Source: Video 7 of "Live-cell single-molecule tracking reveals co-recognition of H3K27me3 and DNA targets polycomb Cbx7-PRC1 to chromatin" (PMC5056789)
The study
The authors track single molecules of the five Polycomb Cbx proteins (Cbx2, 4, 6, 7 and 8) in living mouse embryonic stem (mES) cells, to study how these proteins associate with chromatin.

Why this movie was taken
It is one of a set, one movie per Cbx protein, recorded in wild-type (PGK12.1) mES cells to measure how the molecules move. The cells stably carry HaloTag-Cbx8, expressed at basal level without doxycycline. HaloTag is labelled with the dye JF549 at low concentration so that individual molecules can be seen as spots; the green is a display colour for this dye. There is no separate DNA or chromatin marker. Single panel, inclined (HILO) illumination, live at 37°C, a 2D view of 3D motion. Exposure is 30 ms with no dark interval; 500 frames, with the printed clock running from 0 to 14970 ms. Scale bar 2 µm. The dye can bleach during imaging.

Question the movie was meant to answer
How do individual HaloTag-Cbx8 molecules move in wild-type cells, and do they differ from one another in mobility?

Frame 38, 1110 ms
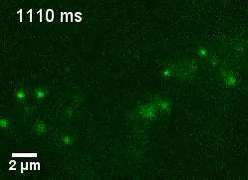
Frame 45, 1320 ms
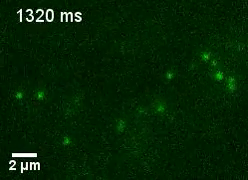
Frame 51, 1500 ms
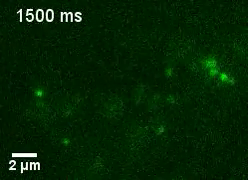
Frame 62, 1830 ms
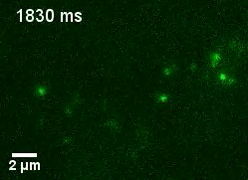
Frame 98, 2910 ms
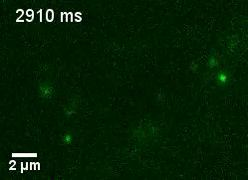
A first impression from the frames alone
A dim fixed HaloTag-Cbx8 site is overlain repeatedly by brighter molecules and outlasts them. Seen: the notes treat this companion piecemeal, but across samples the same place (within about 0.2 µm) carries a dim compact spot at 1110, 1260, 2130, 2910, 2970, 3420, 4260 and 5130 ms. Faint signals lie near it at 0, 420 and 480 ms. Brighter or broader signals overlap or adjoin it near 1290, 1500-1830, 3840 and 4680-4800 ms, and a dim spot is there again afterwards. Established: PRC1 concentrates in local Polycomb domains, and JF549 can flicker. Inference: one held Cbx8 may mark a domain where mobile Cbx8 arrives more often than elsewhere, so local search would be enriched around a bound molecule. Chance crowding, flicker of one dye, or successive occupants could look the same.

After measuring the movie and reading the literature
Fixed Cbx8 molecule with passing neighbours, hotspot unproven
In one cell movie, one Cbx8 molecule stays in place for at least 5.4 seconds while brighter molecules pass over and beside it, but only 1 of the 17 fixed spots in the movie has unusually many passers-by, so a local search hotspot is not shown.

A Cbx8 molecule bound to chromatin should look like a spot that stays put until its dye bleaches or it lets go, while other Cbx8 molecules drift past. Does this companion spot show more, a place to which mobile Cbx8 is drawn? The decisive test, a second-colour domain marker, is not available, and the free NLS and Eed knockout movies held too few fixed spots to serve as controls.

The observation holds. The spot is present from frame 1 to 181, moving about 0.2 µm, and vanishes in one step, as one dye would. Brighter molecules are visibly separate beside it and sometimes sit on it, so flicker does not explain the bright phases. Its early dimness is probably focus.

The interpretation does not follow. I measured signal in a ring 0.32-0.64 µm from each held spot and compared it with random positions weighted by where mobile molecules occur. Only 1 of 17 held sites, this one, shows a significant excess: 57 frames against 8.4 (P=0.002, about 0.03 after correction for 17 sites). By separate bouts it is weaker: 10 against 2.6 (P=0.011, not significant after correction), and 10 against 5.3 for nearby positions (P=0.059). Over half the frames come from f28-71, where one molecule probably wanders nearby; its confinement is not established (P=0.06).

The 17 sites together give a bout ratio of 1.22 (CI 0.66-1.86); H2A gives 1.20 and Cbx7 0.91. An earlier whole-disc measure gave about twofold enrichment, in H2A too, because held dyes change brightness. The ring lessens this but misses some visits seen by eye.

Three results go against a pure crowding account. The site stays high when f28-71 is removed (27 frames; P=0.007, locally 0.037). After bleaching, its place is busier than 88% of a grid. And the Cbx8/Ezh2 rescue movie has a ratio of 1.27 with an interval above one, although no larger than H2A's value. They leave a local domain at this one site possible, at about 13-15%.

The most likely reading is one bound Cbx8 in a crowded region with a lingering neighbour and chance passers-by. The cause is inferred. In the parts read, the paper pools diffusion coefficients and residence times and does not analyse visits. The nearest paper opened reports faster local search inside clusters of Sox2 sites in ES cells; PRC1 is already known to be highly dynamic with few stable binders. What is left as new is one unproven Cbx8 example.

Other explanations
1. A local Polycomb domain or recapture zone at this one site, about 15%. For: frame P=0.002, about 0.03 after correction for 17 sites; the measurements listed against the best explanation; MSD of the linked visitor levels at 0.5-0.6 µm². Against: bouts do not survive correction (0.011 x 17 = 0.18); local bouts P=0.059; confinement test P=0.06 from a greedy link with a 9 px jump limit that itself favours a compact path; reader-selected site; no marker. 2. Successive occupants of one site, about 12%. No gap in frames without visitors and a near-constant position speak against it, but exchange during a visit or within a frame cannot be excluded. 3. Flicker or brightness change of one dye, about 3% for the bright phases: two spots are seen apart and the ring signal rises. Slow focus change probably explains the dim-to-brighter trend. Brightness change did inflate a whole-disc measure (ratio 2.05 here, 2.51 in H2A).

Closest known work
PMC4381973 (nearest opened, by passage): Sox2 in ES cells; binding sites cluster and local search or rebinding is faster inside clusters, from tracking and simulation. Same idea, other factor, many sites. Left as new: only a single Cbx8 anecdote without proof of enrichment. PMC5056789 (source, opened by passage): same data, bound, intermediate/confined and fast Cbx8; no visit analysis in the parts read. PMC7873255 (opened by passage): PRC1 tracking in mES cells, dynamic with a small stably bound fraction, low target occupancy, slower FRAP in Polycomb bodies; no arrival count around held molecules in the passages read. PMC10287935 (Gal4 clusters and search) and PMC8497513 (PRC1 condensates): abstracts only.

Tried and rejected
Separate-spot counting: injected visitors were found 11% of the time at 3.5-5 px and never closer. First arrival script: no output. Whole-disc excess: twofold enrichment here and in H2A, confounded by held-dye brightness; the site at (67,139) fell from 12 bouts to 0 with the ring. Two-Gaussian visitor fit: captured by the bright neighbour from f45. Limits of the ring: it misses visitors beyond 8 px (most of f36-45) and some seen by eye (f142, f150); its sensitivity was not calibrated by injection. Its threshold was lower for H2A and NLS than for the others; H2A repeated at 1500 gave 1.24 (0.35-2.16). The random null is weighted by mobile density but has no nuclear outline, so it may include emptier places and overstate an excess.

